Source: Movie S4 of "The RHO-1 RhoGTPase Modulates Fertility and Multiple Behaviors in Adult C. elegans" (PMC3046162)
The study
RHO-1 is the single C. elegans RhoA ortholog and is needed during development. The authors use heat shock-inducible transgenes to switch on either an active RHO-1 or its inhibitor, C3 transferase, in adults that developed normally, and examine behaviour and anatomy.

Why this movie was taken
It is part of the locomotion analysis. Adults carry hsC3 transferase (nzEx4), which inhibits endogenous RHO-1 when induced. They were heat shocked at 33°C (standard protocol: two 60 min rounds, 30 min apart), then recovered at 20°C for 24 hours before filming; the caption also cites this movie for 30 min after heat shock, so the recovery time is slightly unsure. Single panel, greyscale view through a stereomicroscope, with no fluorescent marker reported. The methods give 10 frames per second for two minutes, but the file has 600 frames, so playback timing is unsure. No scale or clock is given. Touch responses are also discussed; whether and when these animals are touched is not stated.

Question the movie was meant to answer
How do adults move, and how do they respond to touch, after C3 transferase is induced?

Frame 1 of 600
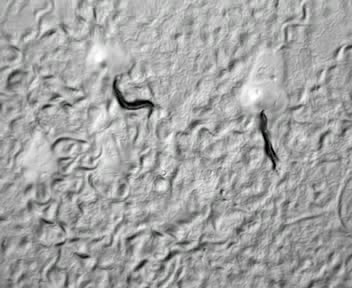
Two adult C. elegans lie on agar, each driven by a compact motor system. Command interneurons choose forward or backward movement. Cholinergic motor neurons contract the body wall muscle on one side while GABAergic neurons relax the opposite side, so a dorsoventral bend travels along the body and pushes the worm over the surface. Gentle touch feeds into the same circuit through touch receptor neurons, normally triggering reversal or acceleration.

Earlier work places RHO-1 in cholinergic motor neurons, where it promotes acetylcholine release, partly by raising diacylglycerol at release sites. C3 transferase ADP-ribosylates Rho and blocks its signalling. Because it was induced only after normal development, a movement defect would point to an ongoing adult need for RHO-1, in neurons, muscle or other tissues, rather than to faulty wiring.

At this moment the two animals hold different postures: one is strongly bent mid-body with a hooked end, while the other is nearly straight, with only shallow bends. The bent worm's muscles can evidently shape the body, but a single frame cannot separate active crawling from a held or slack posture. Curved grooves in the surrounding surface are probably older worm tracks, and cannot be assigned to these animals. Whether bends propagate is the first thing to watch.

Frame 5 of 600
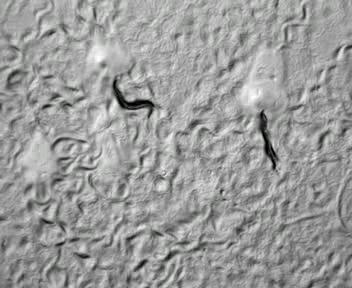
Neither worm's motor circuit produces a visible travelling bend over these few frames: the bent animal keeps its mid-body curve and hooked end, the straighter one keeps its shallow bends, and neither body shifts along the agar. The interval is probably half a second or less, and a crawling adult typically takes around two seconds per undulation on agar, so a normal worm would be expected to advance its bend only partway in this time, and a brief pause would look the same.

The stillness therefore fits reduced motor drive after RHO-1 inhibition, for instance through weaker acetylcholine release, but does not establish it. Nor does the held curve show ongoing contraction, since a relaxed worm can stay in its last posture, pinned to the agar by the surface film of water. Stillness lasting many seconds would be more telling.

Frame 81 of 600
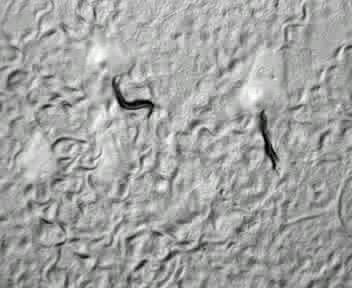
Neither worm crawls: no bend travels along either body, and both ends of each animal stay within about 2% of a body length of where they were. How long this lasts is uncertain, roughly 2.5 to 15 seconds, because the movie refreshes its image only every third frame and its playback rate is unknown. At the short end that is barely one undulation of a normally crawling adult; at the long end it is several. Being caught partway through a cycle is therefore a poor explanation, but a pause is still possible.

The stillness fits low spontaneous motor output. With Rho blocked, motor neurons probably make less diacylglycerol at release sites and release too little acetylcholine to start a vigorous body wave. Failing muscle, general sickness after C3 induction or heat shock, or a quiescent bout would look the same. A response to touch would show whether the circuit and muscles can still be recruited.

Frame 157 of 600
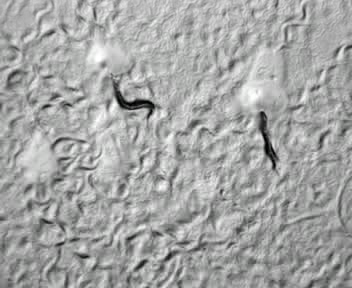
The bent worm's motor system is not silent: the animal begins a very slow slide along its own curve, toward its hooked end. Its upper end thins and draws back by about 6% of a body length, while the dark, wide part of the trunk pushes further into the hook and the tapered tip moves forward by only about 2%. The main bends stay fixed on the agar. That is how a crawling worm moves, with its body passing through bends that stand still on the ground, so a weak wave is probably being driven. Nothing is touching the animal, so the movement is spontaneous.

The hooked end leads and tapers finely, so it may be the tail, which would make this a slow reversal. In other work, blocking Rho signalling in adult cholinergic neurons makes worms lethargic with shallow bends [PMC6150489], and such a sluggish drive would fit here.

The straighter worm keeps its bends and its place. Its stillness cannot separate weak acetylcholine release from muscle that fails to respond, quiescence or sickness. No touch is visible, so evoked movement remains untested.

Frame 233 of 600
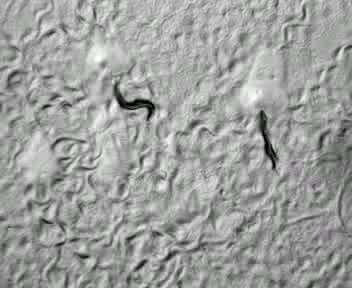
The bent worm keeps sliding slowly toward its hooked end. The boundary between its paler upper segment and its dark gut moves down the body's path by about 6% of a body length, the dark trunk fills more of the hook by about 8%, and the tapered tip advances by about 5%, while the mid-body bends hold their place on the agar. The upper tip itself barely moves now. Over roughly 2.5 to 15 seconds, a wild-type worm would usually cover far more ground, so this is residual locomotion: enough muscle drive to creep, not enough to crawl away.

The pale segment is about a fifth of the body, much as a pharynx in front of a dark intestine would be, so the upper end is probably the head and the movement a slow reversal. Fresh activity in the trunk argues against death or complete paralysis in this animal. Weak acetylcholine release after Rho inhibition remains a reasonable cause, but partly failing muscle or sickness could give the same creep.

The straighter worm keeps its shallow bends and its place. The edge of the field beside it has just darkened, possibly the shadow of a tool being brought in for a touch test. Nothing has visibly contacted either worm.

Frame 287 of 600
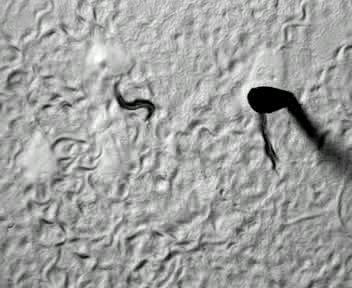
The straighter worm's touch circuit is now probably being challenged, and no escape movement follows so far. A pick comes in from the side, covers the worm's upper end, shifts up and down over it and sharpens into the same focus as the body, so it has probably descended to the worm's level, although it hides the actual point of contact. The lower trunk and the tapered end stay in place, with no reversal or forward surge.

The uncovered end tapers to a fine point, as an adult tail does, so the covered end is probably the head. In wild-type worms, touch to the front of the body excites anterior touch neurons, and touch to the nose excites receptors such as ASH and FLP; both drive backward command interneurons [PMC4281349]. The pick has covered the head for roughly 1 to 6 seconds, but it came into sharp focus only toward the end, so firm contact may be recent. Failure here could lie in sensory input, acetylcholine release or muscle.

The bent worm, untouched, has stopped its slow slide: both ends hold their place within about 2% of a body length. Its creep was therefore a bout that ended by itself, and the worm now gives a still baseline for its own touch test.

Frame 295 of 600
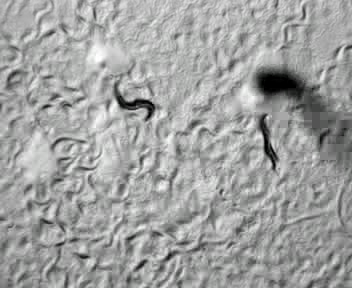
The straighter worm does not escape its probable head touch, but its head end changes posture. The pick stays in the worm's focal plane, then blurs as it lifts and moves off, leaving the lower trunk and tapered tail where they were. No backward wave starts during the stimulus or just after release, although the interval is only about 0.3 to 1.6 seconds, so a slow response is still possible.

The uncovered head end is now hooked to one side and sits slightly lower than before the pick arrived, when it pointed straight ahead. A head withdrawal would explain this: in other work, some touches to the side of the head evoke a withdrawal through OLQ and IL1 neurons without a full reversal [PMC4281349]. That would mean the touch was sensed and that head muscle can still contract while the trunk makes no wave. The pick could equally have dragged the tip, since it moved toward the hooked side as it lifted, and it hid the moment of change.

Failed sensing, weak acetylcholine release after Rho inhibition and unresponsive muscle therefore all remain possible for the missing reversal. The bent worm also stays still.

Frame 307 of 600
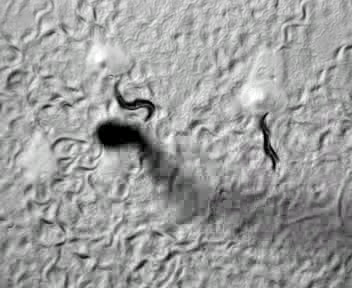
The straighter worm's motor system still launches no reversal after the pick leaves. With its whole body exposed again for about another 0.4 to 2.4 seconds, its tail keeps its place and no backward wave forms. A wild-type worm touched effectively on the head usually reverses within about a second, so a merely slow response is becoming less likely.

Its head end stays hooked to one side, displaced by about 8% of a body length from its straight position before the touch, and the nearby trunk has shifted by a smaller amount. The body was therefore probably contacted. Either it answered with a local head withdrawal that never spread into a trunk wave, or the pick bent it and too little muscle force followed to restore the posture. If the first is right, sensing and head muscle work and the deficit lies in recruiting the trunk; if the second, lost sensing, weak acetylcholine release after Rho inhibition or unresponsive muscle all remain possible.

The pick now hovers, blurred, near the bent worm without visibly touching it. That worm keeps its curve and place, and its own touch response remains untested.

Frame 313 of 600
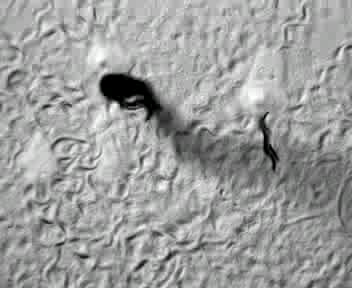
The bent worm's touch circuit is now probably being challenged too, and its motor system shows no escape so far. The pick crosses to the worm's upper end, the probable head, then drops back over the upper limb and part of the trunk. Until it is covered, the worm keeps its curve; the exposed mid-body and lower hook then stay in place, with no travelling bend.

The pick reaches the trunk only at the end of this 0.2 to 1.2 second interval, so the touch neurons, command interneurons and muscle have had almost no time to respond. Touch to the front half would normally drive a reversal, tail first. The pick hides the limb it covers, so a flinch there would not be seen.

The straighter worm keeps its hooked head and its place, extending its failure to reverse after release.

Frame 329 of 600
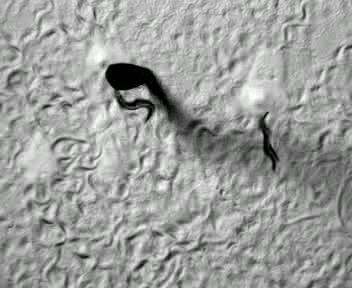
The bent worm still makes no clear escape, now with about 0.5 to 3 seconds for touch signals to pass through command interneurons to muscle. The pick draws back off the trunk, then makes small up-and-down shifts over the worm's upper end, probably repeated prods. The uncovered trunk keeps its S-shaped curve, and the tapered end has moved along its path by no more than about 2% of a body length, too little to call a response.

The exposed hooked end is probably the tail and the covered end the head. Effective touch there normally drives reversal through the anterior touch neurons and backward command interneurons.

The pick's movements do not drag the body, so contact may have been light, and the hidden end could still have flinched. A wild-type worm would often be moving by now, so a slow or weak response fits reduced acetylcholine release after Rho inhibition, but poor sensing, unresponsive muscle or sickness would look the same. The straighter worm keeps its hooked head and its place.

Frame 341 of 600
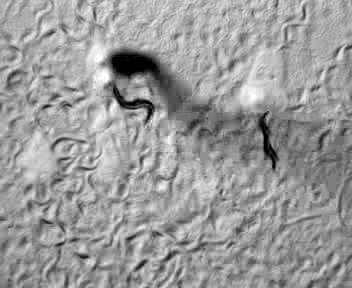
The bent worm's motor system shows the first hint of movement as the prodding goes on. The pick dips back over the upper limb, shifts sideways, then blurs as it lifts away. When the body is uncovered, the curve in the middle is the same, but the tapered tip lies slightly further along its path, by about 1 to 2% of a body length. About 1 to 6 seconds have passed since the pick first reached the trunk, so any response is slow beside the prompt reversal of a wild-type worm.

A new pale patch now lies beside the worm's upper end, where the pick had just been. Because it appeared during this prodding, it probably is dented agar, making firm pressure next to the worm likelier, though not proving contact with the skin.

No vigorous escape follows. That fits Rho inhibition weakening motor output, probably through reduced acetylcholine release, but poor sensation, unresponsive muscle or sickness remain possible. The pick hides the head for most of the interval, so a twitch there cannot be excluded.

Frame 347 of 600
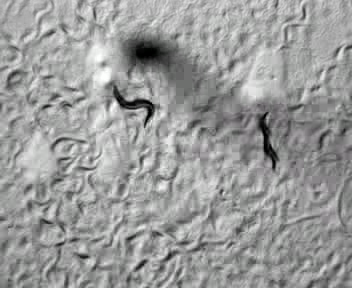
The bent worm now retreats, slowly and a short way, as the pick lifts off. Its tapered end pushes forward along its own path by about 4 to 5% of a body length, and its upper end, clear of the pick again, lies about 3% further back than before the prods. The mid-body bends keep their place on the agar, so the body is sliding through them toward the probable tail. This is most likely a weak reversal: anterior touch recruiting backward command interneurons, which then drive trunk muscle with little force.

The worm had been still just before it was prodded, so the timing, about 1 to 7 seconds after the pick first reached the trunk, supports a touch-evoked response, although it had also crept spontaneously earlier. A push from the pick, or the wet surface relaxing after it left, could have contributed to the first shift.

If active, sensation, motor output and muscle all survive to some degree, and Rho inhibition leaves a response that is small rather than absent. Low acetylcholine release would explain a feeble reversal, as would weakened muscle. The straighter worm does not change place.

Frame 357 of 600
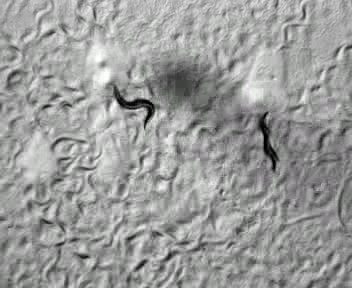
The bent worm holds the ground it has just gained and creeps a little more as the pick blurs further and drifts into the space between the two animals. Its tapered end advances and its head end withdraws by about another 1% of a body length each over roughly 0.3 to 2 seconds, with the trunk's bends fixed on the agar. Because the shift persists and goes on after the pick has let go, elastic recoil explains it less well than weak muscle drive.

The straighter worm makes no reversal, 2 to 12 seconds after the pick left it, and its head stays hooked to the side. A delayed escape is becoming a poor explanation for that animal.

The two worms therefore answer differently: one with a slow retreat, the other with at most a local head bend. Reduced acetylcholine release after Rho inhibition fits both, if the drive falls short of or barely reaches what a trunk wave needs, but a difference in the strength of the prods would do the same. Lost sensing remains possible only for the straighter worm.

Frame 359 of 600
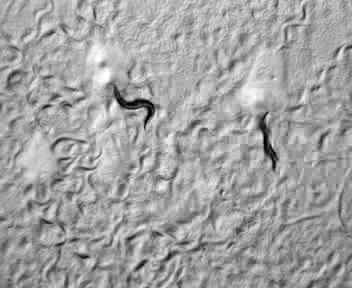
Neither worm's posture changes measurably as the pick leaves the field, an interval of less than half a second, so it adds little on its own. It does settle that the pick was withdrawing rather than returning for another immediate prod, so any further movement will be free of the tool.

In other work, currents recorded from PLM touch neurons are rapidly adapting and appear both when force is applied and when it is released [PMC4281349]. If the anterior touch neurons behave alike, each prod that reached the skin gave the circuit two chances to recruit the command interneurons. The bent worm's small retreat came around the end of its prodding, which suits either. The straighter worm has produced no reversal, so its contact may have been lighter, or its circuit or muscle weaker.

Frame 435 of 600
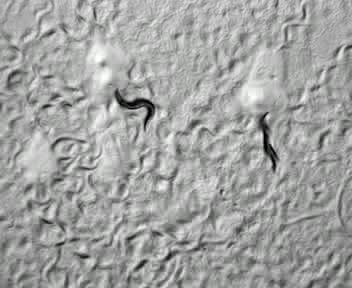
The bent worm goes on withdrawing its head with nothing touching it. Over roughly 2.5 to 15 seconds its upper end shortens back along its own path by about 6% of a body length and becomes more upright, while the tapered end advances only about 1%. The body thus draws in from the front, and the trunk's curve stays where it was. Together with the earlier slide, this is a slow, unfinished retreat away from where the pick worked.

Because the pick has gone, muscle activity is the simplest explanation, so this animal is alive and can still contract anterior muscle. A wild-type worm would normally have finished such a reversal in a few seconds and turned or moved forward again. The sluggishness fits Rho inhibition leaving trunk motor neurons with too little acetylcholine release for a strong wave; weakened muscle or sickness could look the same.

The straighter worm stays in place with its head hooked and makes no delayed escape.

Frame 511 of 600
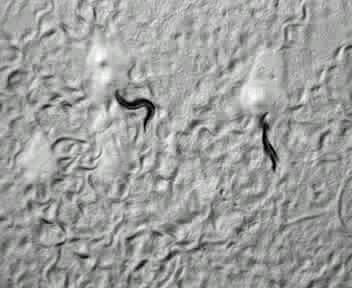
The bent worm's retreat has almost run out: over another 2.5 to 15 seconds its head end and tapered tip move by only about 1 to 2% of a body length each, with the bends fixed. It neither turns nor moves forward again, as wild-type worms usually do after a reversal. A circuit that can start a backward movement but not sustain it would fit limited acetylcholine release after Rho inhibition, though tired or weakened muscle would look alike.

The straighter worm is not entirely still either. Its neck begins to shift, by about 2% of a body length, while its tail stays in place. Nothing is touching it, so this is either weak muscle activity or a slow relaxation of the posture left by the touch.

A heat shock promoter can express C3 transferase in many tissues, so Rho may be blocked in several sets of neurons and in muscle. Another explanation for the lethargy is stress-induced sleep, in which ALA and RIS neurons suppress movement for hours after strong heat [PMC12308320]. This is a concern mainly if these animals were filmed 30 minutes after heat shock rather than 24 hours, and heat-shocked controls without C3 would be needed to separate the two.

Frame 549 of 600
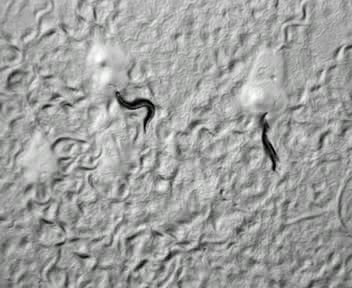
Neither worm crawls over another 1 to 8 seconds, but the straighter worm's front end keeps changing shape very slowly. Its hooked head begins to straighten and its neck shifts further to the same side, each by about 1% of a body length, while its tail stays put. The image becomes crisper near the end and the change holds. This is too small and slow to be a head sweep, but it suggests weak muscle activity or gradual relaxation in the front of the body.

The bent worm holds its curve, with both ends within about 1% of a body length of where they were, so its retreat has effectively stopped. That fits continued low acetylcholine release after Rho inhibition, but weakly responding muscle would look the same. Levamisole, which activates acetylcholine receptors on muscle directly, could help separate them: strong contraction would point to a fault upstream of muscle, though not specifically to reduced release.

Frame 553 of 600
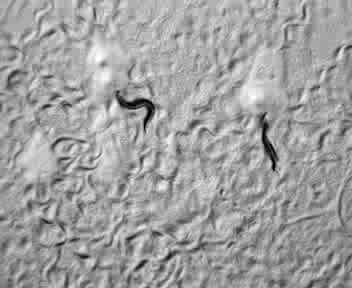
Neither worm's motor system does anything measurable over another 0.1 to 0.8 seconds: both trunks keep their bends and their place. The bent worm's upper tip looks a little more upright only in the last frame, when compression coarsens the whole scene at once, so that is not evidence of head muscle contracting.

The lack of renewed crawling, about 6 to 39 seconds after the pick left, remains consistent with Rho inhibition reducing acetylcholine release, without separating that from weakly responding muscle or sickness. The bent worm's earlier slow slide and retreat show that this stillness is not complete paralysis; the circuit can still produce a little movement and then falls quiet again.

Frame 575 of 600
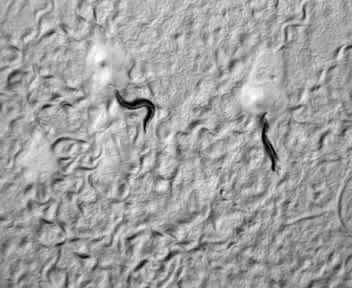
Neither worm starts a body wave over another 0.7 to 4 seconds. The bent worm's trunk curve and both its ends hold still, and its upper tip keeps its distance from the pale patch of probably dented agar where the pick worked, so its retreat has not resumed. The straighter worm's tail and trunk also keep their place; its hooked head straightens by about another 1% of a body length, continuing the very slow change in its front end.

Nothing here narrows the cause. Lasting lethargy fits too little acetylcholine release after Rho inhibition, but weakly responding muscle or sickness would look the same.

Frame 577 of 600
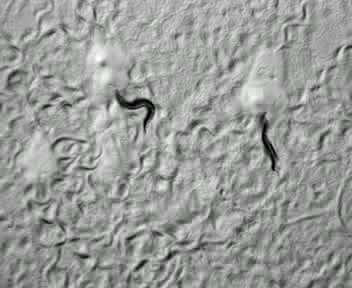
Neither worm's motor system changes its output: both trunks hold their bends and their place over less than half a second, a small part of one normal crawling cycle. The straighter worm's upper tip loses its fine hook in the last frame, when compression blurs the surrounding agar too, so that sudden loss should not be read as head muscle relaxing, even though the head has been straightening slowly.

The useful evidence remains the absence of crawling since the pick left, about 7 to 44 seconds, following the bent worm's brief retreat. Weak acetylcholine release after Rho inhibition is still a reasonable explanation, with weakened muscle or sickness as alternatives; stress-induced sleep is a serious one mainly if the animals were filmed 30 minutes after heat shock.

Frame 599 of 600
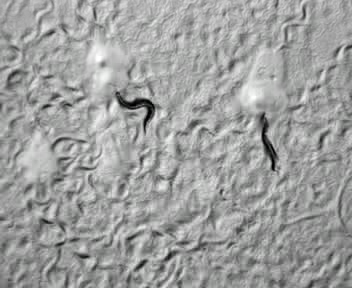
Neither worm starts a body wave in the last 0.7 to 4 seconds. The bent worm keeps its trunk curve and its place. The straighter worm's tail stays put while its hooked head straightens by another 2% of a body length, visible as the image sharpens, so a little posture change persists in its front end.

Both animals therefore end without having crawled away at any point in a recording that spans somewhere between 20 seconds and 2 minutes. They are not immobile, though. The bent worm crept spontaneously before it was touched and retreated slowly after it was prodded, and the straighter worm's head and neck changed posture.

This supports a severe reduction of spontaneous and touch-evoked locomotion after C3 induction, short of full paralysis, as expected if adult motor output needs RHO-1, probably to sustain acetylcholine release onto body wall muscle. The movie cannot place the fault in neurons or muscle. Stress-induced sleep should normally have passed after 24 hours of recovery, so it is a serious alternative mainly at 30 minutes.

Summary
A crawling worm passes dorsoventral bends along its body: command interneurons set direction, and cholinergic and GABAergic motor neurons contract and relax opposing muscles. Touch neurons feed this circuit. In earlier work, RHO-1 promotes acetylcholine release and blocking it in cholinergic neurons causes lethargy [PMC6150489]; C3 inhibits it.

Both worms are lethargic, but neither is completely immobile. Before any touch (about frames 90–230), the bent worm slides slowly through its own fixed bends toward its tapered end by about 7–9% of a body length, then stops. The straighter worm stays still. The straighter worm is then probably prodded on the head (about frames 258–295) and does not reverse, but its head end is left hooked to one side by about 8% of a body length. The bent worm is prodded from about frame 313 to 341 and slides the same way again, fastest around frames 331–350, then more slowly: by frame 599 its head end has retreated another 13% and its tail advanced another 11%. After about frame 435 it barely moves, while the straighter worm's head and neck slowly change posture without displacement. The file refreshes its image every third frame, so it spans anywhere from about 20 seconds to 2 minutes.

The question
Partly answered. After C3 induction, spontaneous locomotion is severely reduced: no net movement in one worm (frames 1–248) and a short, slow slide in the other (frames 81–233). Touch responses are weak and differ. The straighter worm shows at most a local head bend (248 against 306), which the pick may have caused. The bent worm makes a small, slow retreat (306 against 435), probably a reversal because its pale, pharynx-like end trails and its tapered end leads. In Movie S3, where C3 is expressed in neurons, a prodded worm that had been almost still reverses with clear body waves, by about half a body length or more. The heat shock worms here respond less, though the lines, C3 levels and prods differ. With two worms, hidden contact, uncertain recovery time and no heat-shocked control without C3, the movie cannot show that Rho inhibition is the cause or locate the defect.

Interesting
1. The bent worm creeps before it is touched as well as after. Its bends stay fixed while its body slides through them, so some motor output and muscle survive. I am confident of both shifts and that the first is spontaneous, since no tool was near. I am moderately confident that the second is touch-evoked, because it follows a still period (240–306) but resembles the earlier bout; pushing by the pick could add to it. Test: midline tracking with calibrated touch and mock prods on the agar.

2. The two worms differ. C3 dose may vary, since extrachromosomal arrays, as the nzEx4 name suggests, can be mosaic, or the prods may have differed: the agar is newly marked beside the bent worm only. Low confidence from two animals. Test: compare integrated and tissue-specific C3 lines, measure expression in each worm, and repeat matched touches.

3. The bent worm's retreat fades without visible turning or renewed forward crawling (435–599), whereas wild-type reversals usually lead back to forward movement. Rho inhibition may leave the circuit able to start a movement but not sustain it, perhaps through limited acetylcholine release. Speculative. Test: optogenetically drive cholinergic neurons repeatedly while imaging muscle calcium, and try phorbol ester rescue.

